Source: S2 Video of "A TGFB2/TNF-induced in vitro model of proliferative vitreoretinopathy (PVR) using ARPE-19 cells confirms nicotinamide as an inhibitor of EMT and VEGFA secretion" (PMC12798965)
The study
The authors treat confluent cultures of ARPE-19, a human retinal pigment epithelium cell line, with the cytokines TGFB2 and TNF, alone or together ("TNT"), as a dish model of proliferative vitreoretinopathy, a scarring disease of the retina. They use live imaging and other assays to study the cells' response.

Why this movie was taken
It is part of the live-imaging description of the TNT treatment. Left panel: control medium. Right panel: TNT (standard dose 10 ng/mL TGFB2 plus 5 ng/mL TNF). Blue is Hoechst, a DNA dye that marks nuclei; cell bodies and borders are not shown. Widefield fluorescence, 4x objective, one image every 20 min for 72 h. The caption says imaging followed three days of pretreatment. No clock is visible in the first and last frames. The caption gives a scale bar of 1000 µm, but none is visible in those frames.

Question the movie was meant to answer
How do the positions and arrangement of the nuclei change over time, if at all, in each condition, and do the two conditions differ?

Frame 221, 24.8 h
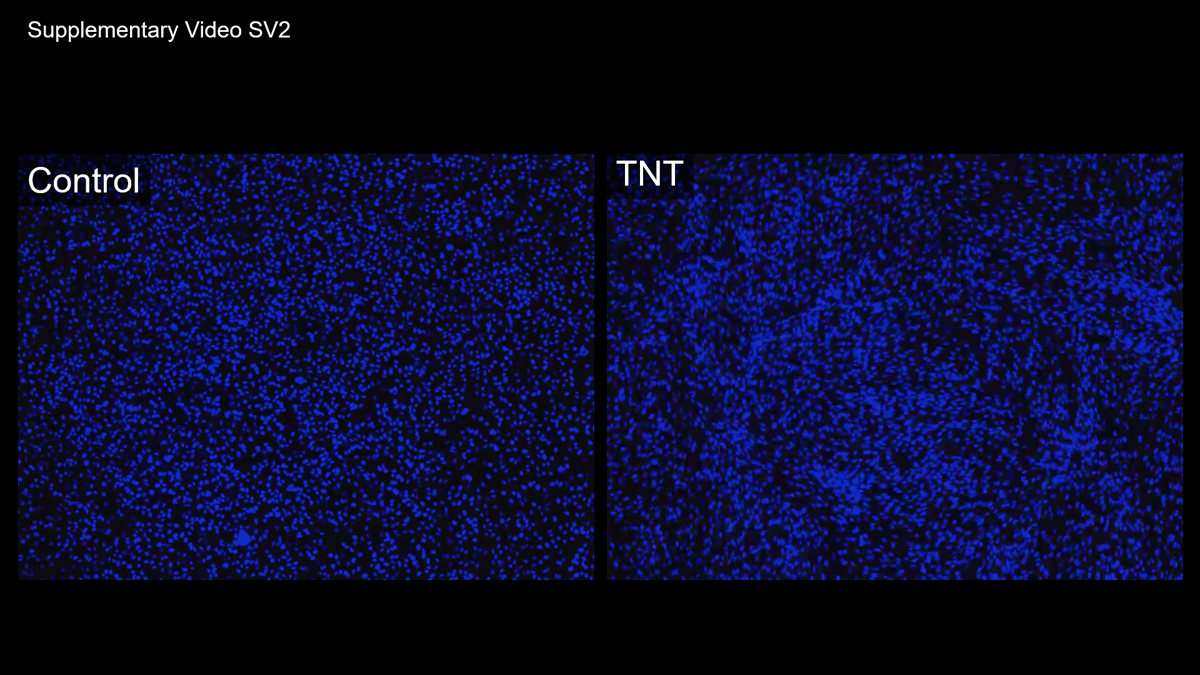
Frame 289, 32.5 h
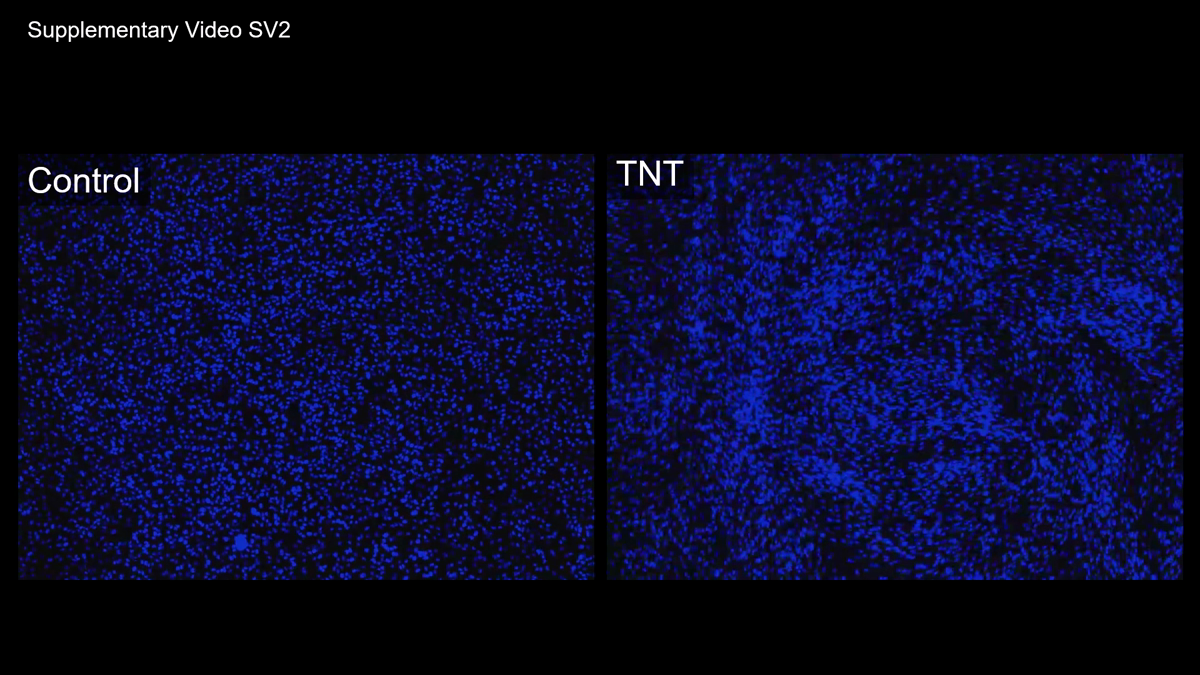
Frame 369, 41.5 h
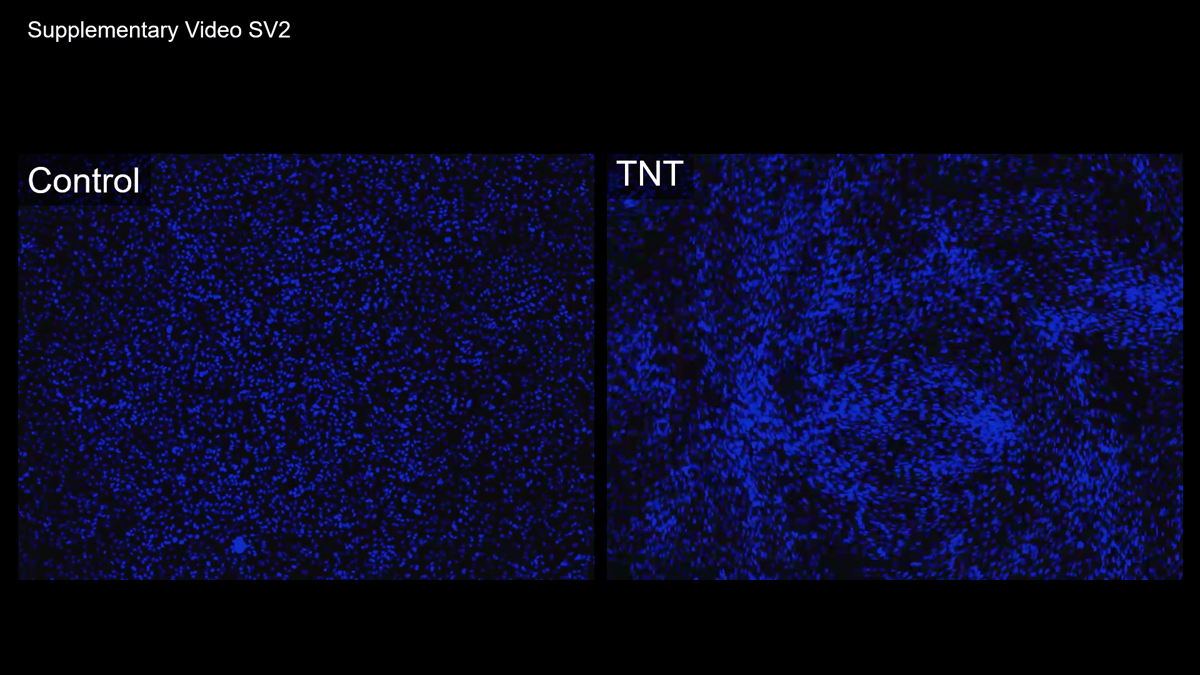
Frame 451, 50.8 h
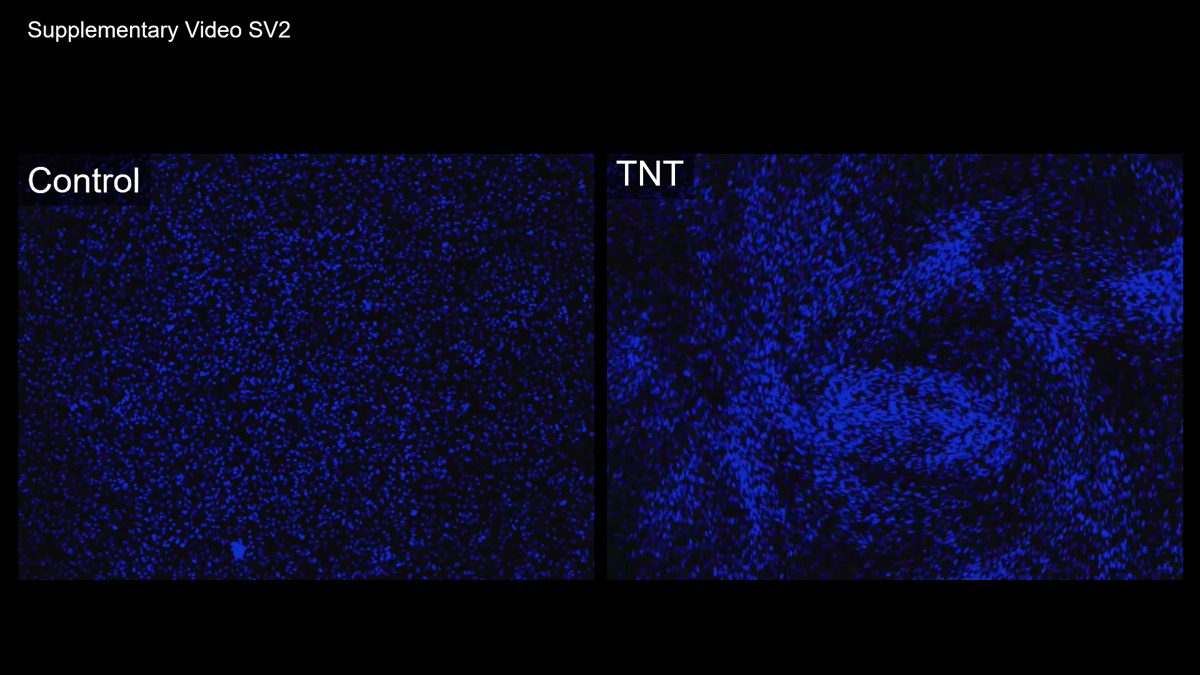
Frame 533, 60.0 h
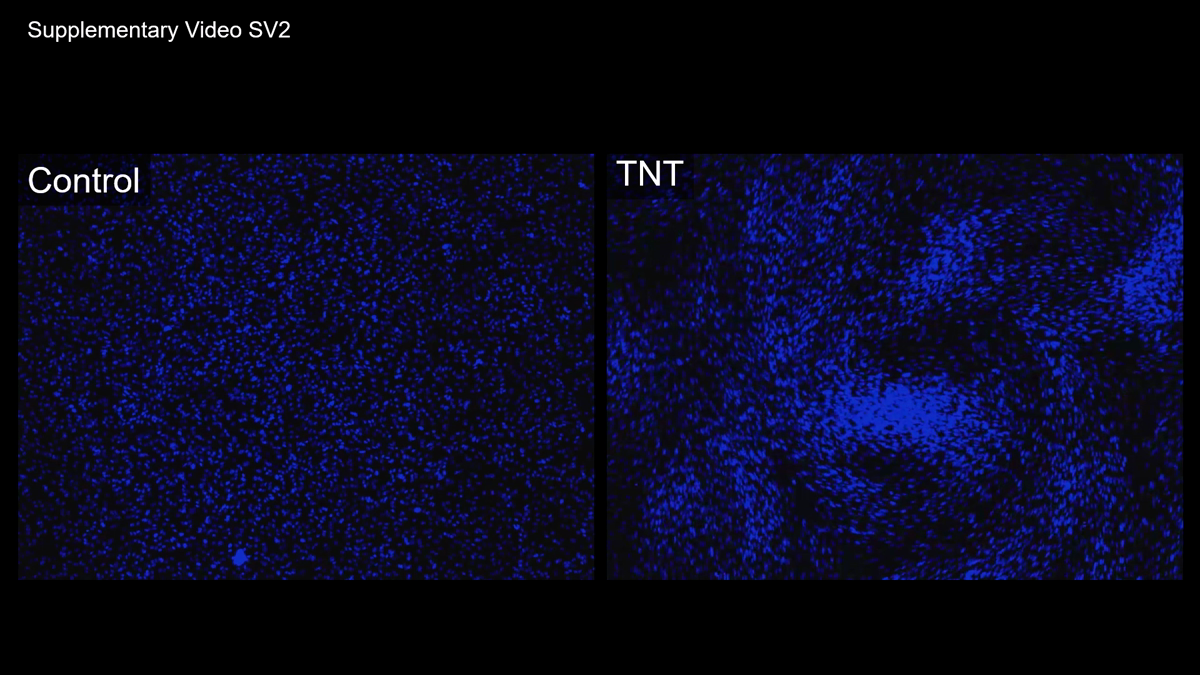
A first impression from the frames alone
Before it compacts, the future island is an eye-shaped loop with two crowded ends and a sparse interior that later closes. Seen: at about 35-45 h two arms of nuclei enclose a nucleus-poor space. The end facing the crossing stream is densest at 41.5 h and the end facing the long stream catches up by 45-47 h. By 47.7-50.8 h the arms close and density evens out. The aggregate therefore did not grow outward from one seed: a seam opened at about 27-32 h inside a broader aligned area, then closed again as the two parts merged. Inference: the two ends resemble a pair of orientation defects capping an aligned lens, and line tension round the loop, like a purse string, could zip it shut.

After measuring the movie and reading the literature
Two cell clusters merge into one clump
In the one treated field examined, a single dense clump of eye pigment cell nuclei formed when two crowded spots at the ends of an oval patch of aligned cells moved together and fused; why this happened was not tested.

Tests not available come first: there is no second well, no live actin or matrix and no inhibitor, so mechanism is untested and every claim rests on 1 island in 1 field.

Under TGFB2 plus TNF, ARPE-19 cells elongate, align and pile into aggregates. The first reader proposed that the main island began as an eye-shaped loop rather than one seed. The core of that is seen. Nuclear signal along the long axis has two peaks and a trough at 42 h (1.98, 1.13, 2.38 times the frame mean) and one peak by 60 h. The right end crowds first and the left follows by about 45 h. The authors' track maps of the same field show two holes becoming one.

Several details fail. The middle is average, not empty. The loop is complete at only 4 of 9 times scanned, none after 40 h, and deeper gaps lie elsewhere in the field. Fusion is at 52-60 h, not by 50.8 h.

The orientation-defect idea is supported as a pattern. A +1/2 defect sits at each end at 15 of 15 sampled times from 40 to 68 h, at three smoothing scales, though these samples are not independent. From 40 h both ends move along their defect tails, toward each other. Cause is not supported: the left defect is stable only from 38-40 h, after that end began to crowd, and during 25-35 h the right end was filled by rightward motion toward the defect head.

The purse-string idea is open. The lens shrinks mainly across its axis until 45 h, equally in both directions at 45-55 h, and its interior converges as well. That convergence matches interior filling in 3 of 8 intervals (45-60 h), is wrong in sign at 35-40 h, and over the whole lens exceeds signal growth. Bulk contraction is sufficient for the late interior filling but does not exclude rim tension. Ordinary merging of neighbouring foci, with defects as bystanders, remains a serious rival.

The source paper describes alignment, convergence and aggregates, and S3 Fig plots two patches at 48 h and one at 72 h without comment. S5 Fig at 48 h shows a single patch under an arch of tracks, which speaks against a general rule. S4 Fig and Fig 4 were not opened.

The nearest paper opened ties stationary +1/2 defects in contractile sheets to crowding and layering, including RPE1 cells. What remains new, in eight searches, is one case of two foci at two defects fusing into one island. More wells, and defect positions before crowding, would decide whether it matters.

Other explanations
Overlapping accounts, so they do not sum to one.
(1) Purse-string or rim tension, 20%, untested. FOR: at 25-45 h shrinkage is across the lens (-0.008 to -0.016/h) with little along it (+0.005 to -0.007/h), so arms approach first; top and bottom arms move inward at 45-56 h. AGAINST: at 45-55 h along and across are equal (-0.015/-0.013; -0.017/-0.017/h), the interior converges too, and the loop is incomplete after 42 h. None of this excludes it; actin is needed.
(2) Ordinary coarsening: nearby foci in a contracting sheet merge and defects are bystanders, 40%. FOR: other foci occur, deeper gaps lie elsewhere, and the left defect does not precede crowding. AGAINST: the persistent defect pair at 40-68 h.
(3) Directed streaming feeds the ends, 50% as a contributor. FOR: rightward flow into the right end at 25-35 h; lower arm moving left at 2.4 px/h at 40-45 h and up at the left end; curl 0.03-0.04/h at 25-45 h. AGAINST: no individual cells traced; averaged backward tracing could not assign origins.
(4) Focus, bleaching or display artefact, under 5%: same structure in the track maps. A contribution of layering to brightness is likely.

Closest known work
Nearest opened: PMC10019763 (keyword passages), crisscross multilayering: contractile C2C12 sheets accumulate cells and become multilayered at stationary +1/2 defects, also seen in RPE1 cells. Same: persistent +1/2 defects, crowding, layering, a retinal pigment epithelial line. Different: there accumulation is at the defect head and gives crisscross bilayers (15 immobile defects measured); here crowding lies inside the cores and two foci fuse. Left as new: one case of two foci, at two defects of one lens, fusing into one aggregate.
PMC12798965 (source, opened): aggregates, no formation geometry in text.
PMC10136838 (opened by keyword): related RPE EMT work; nothing on formation geometry in the passages seen.
Abstract only: PMC5515442 (TNF plus TGFB2 aggregates in ARPE-19); PMC10372565 (fibroblast density near patterned defects); PMC13594122 (ECM stabilises defects in myoblasts); PMC9617469, PMC8470239, PMC7387529 (condensation and spheroid fusion).

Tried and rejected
Nucleus-peak density: no loop seen. Backward tracing through averaged flow: near-uniform shrinkage, printed numbers lost, too smoothed to assign origins. Template scan: rejected the idea that the loop is exceptional in its field, and that it is complete after 42 h. The -1/2 density deficit varies with smoothing (median rank 0.63, 0.24, 0.03), so not used. S4 rejected as a replicate: sparse field. Withdrawn from my first version: that shrinkage is isotropic throughout (true only at 45-55 h), that the foci were gathered tailward (false for the right focus at 25-35 h), and that ten searches were made (eight were).

